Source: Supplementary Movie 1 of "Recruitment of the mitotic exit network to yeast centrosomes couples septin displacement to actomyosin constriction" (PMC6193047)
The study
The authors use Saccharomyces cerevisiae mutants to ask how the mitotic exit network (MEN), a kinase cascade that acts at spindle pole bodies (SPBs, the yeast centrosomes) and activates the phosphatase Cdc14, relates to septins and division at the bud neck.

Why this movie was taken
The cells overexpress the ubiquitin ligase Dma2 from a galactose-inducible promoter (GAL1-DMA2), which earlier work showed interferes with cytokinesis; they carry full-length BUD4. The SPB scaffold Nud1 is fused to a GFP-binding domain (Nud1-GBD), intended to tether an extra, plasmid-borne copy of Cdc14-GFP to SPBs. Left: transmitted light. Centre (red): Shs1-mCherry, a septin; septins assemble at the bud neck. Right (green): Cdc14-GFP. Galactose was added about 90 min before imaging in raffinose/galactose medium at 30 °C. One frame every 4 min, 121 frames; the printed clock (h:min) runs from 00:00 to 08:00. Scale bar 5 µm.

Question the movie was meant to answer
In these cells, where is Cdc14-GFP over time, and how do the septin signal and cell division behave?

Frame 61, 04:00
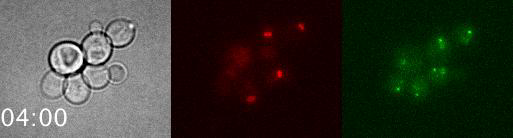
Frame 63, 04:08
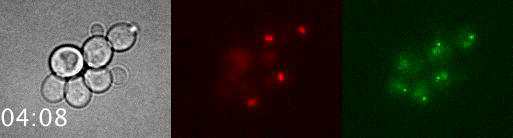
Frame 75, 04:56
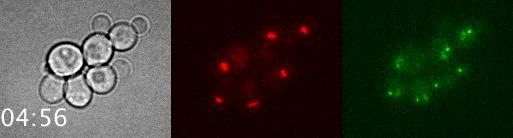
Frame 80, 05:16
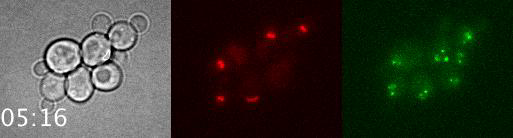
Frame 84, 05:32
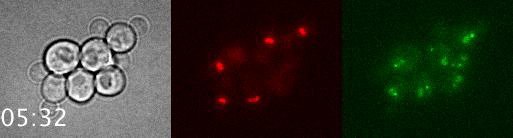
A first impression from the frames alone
Apparent mitosis and septin clearance in a cell with no visible bud. Seen: this cell gathers Shs1 by about 03:50 but shows no clear bud for nearly three hours. At 06:36-06:40 its Cdc14-GFP stretches and foci reach opposite ends of the same body. Shs1 fades by 06:44 and is gone by 06:52, on the same fast timescale as in budded cells. Two foci then stay in one body, and weak Shs1 returns by about 07:28 on the same side of the cell as the failed assembly. Established: the spindle position checkpoint normally holds MEN off until an SPB enters the bud. Inference: Cdc14 held at SPBs may let septin clearance and mitotic exit go ahead without SPB entry into a bud. Clearance would then be triggered by anaphase or Cdc14 rather than by neck geometry. This would be a cost of the tether as well as a rescue.

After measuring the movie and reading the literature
Septins clear from a seemingly budless dividing cell
One yeast cell (1 of 10 divisions measured) with no detectable bud appears to stretch its spindle inside a single body until one pole touches the septin patch, and its septins vanish within the next 4 to 8 minutes.

In budding yeast, septins ring the bud neck and leave it when the mitotic exit network fires, normally after a spindle pole enters the bud. Here Cdc14-GFP is tethered to the poles, so its foci report pole position. No membrane or nuclear marker, separate z planes or untethered movie exist, so a bud stacked above or below the cell, and the role of the tether, cannot be tested.

One of ten measured divisions lacks a visible bud. This cell keeps Shs1 for 180 min; a visibly budded neighbour took 176 min, so the wait is not distinctive. Just outside the neck, eight of eight visible buds gave green haze of 16-23 units; this cell gave 4.8. Its septin structure is longer than eight budded necks (10.6 against 7.2-9.0 px) and forms an arc inside the limb.

At f100-101 the signal stretches and two foci lie about 4.5 um apart within one outline. At f101, and in no other of 44 frames, a focus sits within 2 px of the septin peak. Septin signal relative to the body drops from 4.06 to 1.72 to 1.33 over the next two frames and weakly returns near the same site from f112-113. In nine of nine budded divisions a pole passes 8-24 px beyond the neck; here no focus is seen beyond it, and the next one found lies back in the body.

Several results weaken this. The weak haze outside the cell exceeds its pre-septin level and outlasts the septins, so it is not just glow. The focus is missing at f102. Two foci do not clearly persist after f114. The haze controls cannot exclude a stacked bud. I put a hidden bud at 30% and a budless or stub-budded division at 60%.

The first reader omitted the pole-septin contact. Because it precedes clearance, the event need not be checkpoint bypass; licensing at bud-like cortex would also fit. Clearance came 4 min after contact, faster than in budded cells where contact was sampled (8 min or more), so timing is not identical either.

The source passages report 97% rescue and not this event; Fig. 7b shows a different, budded field. The nearest paper opened, PMC4450052, shows exit after anaphase in the mother when Bub2 or Bfa1 is tethered to both poles. What would be new is clearance without a bud, seen once. The strain list includes the untethered control; scoring it with z-stacks and histone, membrane and tubulin markers would settle the matter.

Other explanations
1. Hidden bud above or below the body, normal mitosis (about 30%). For: pole contact precedes clearance; weak haze persists after septin loss; rim darkening; unequal later visibility of foci. Against: haze far below visible buds, limb geometry (inference), arc length. Not excluded; it is the first reader's own refuter.
2. Stub bud below resolution: contained in the favoured reading and not separable from no bud.
3. Checkpoint bypass caused by SPB-tethered Cdc14 (about 15%; overlaps the favoured reading). For: SPB tethering of Bub2/Bfa1 causes bypass; D2 clears quickly after contact. Against: the pole reaches the septin site first; 1 event; no untethered control; untethered cells also slip.
4. Bleaching, compression or focus (under 5%): abrupt fall with steady body background.
5. Foci from the neighbouring mother (about 5%): the mother's focus is resolved separately at about (63-65,67-69).

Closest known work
Nearest: PMC4450052 (opened). Tethering Bub2 or Bfa1 to both SPBs makes dyn1 cells exit and rebud after anaphase in the mother. Same: SPB tether and anaphase in one body. Differs: Tem1 level rather than Cdc14. Left as new: septin clearance with no visible bud, seen once, cause untested.
PMC8750578 (opened): hyperactive nud1-A308T bypasses the checkpoint, giving multinucleate and anucleate cells; not a Cdc14 tether.
PMC4887205 (opened): zone model; some untethered cells with mispositioned spindles exit in the mother, so slippage is a rival.
PMC3343086 (opened): Dma proteins, septins and the checkpoint; GAL1-DMA2 cells rebud with new septin rings before dividing; no budless anaphase in passages read.
PMC6545438 (opened): commentary on the source; septins appear at the presumptive bud site in unbudded cells; no budless anaphase in passages read.
PMC8577847 (opened): Bud14 loss gives checkpoint failure and multinucleation. PMC5286211: abstract only.

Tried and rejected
Faint bud by averaged, stretched images: none seen, not decisive. Rim darkening as a sign of a bud underneath: cannot separate lifting from growth. Septin glow as the whole source of D2's weak haze: rejected, it outlasts the septins. Long wait as abnormal: rejected, D1 took 176 min with a bud. Chance overlap of focus and septins: unlikely, 1 of 44 frames, at maximal spindle stretch. My earlier 12-20 min delay, read from montages: replaced by measured 4-20 min. Bleaching: rejected. Searches on unbudded binucleate cells: no closer match.

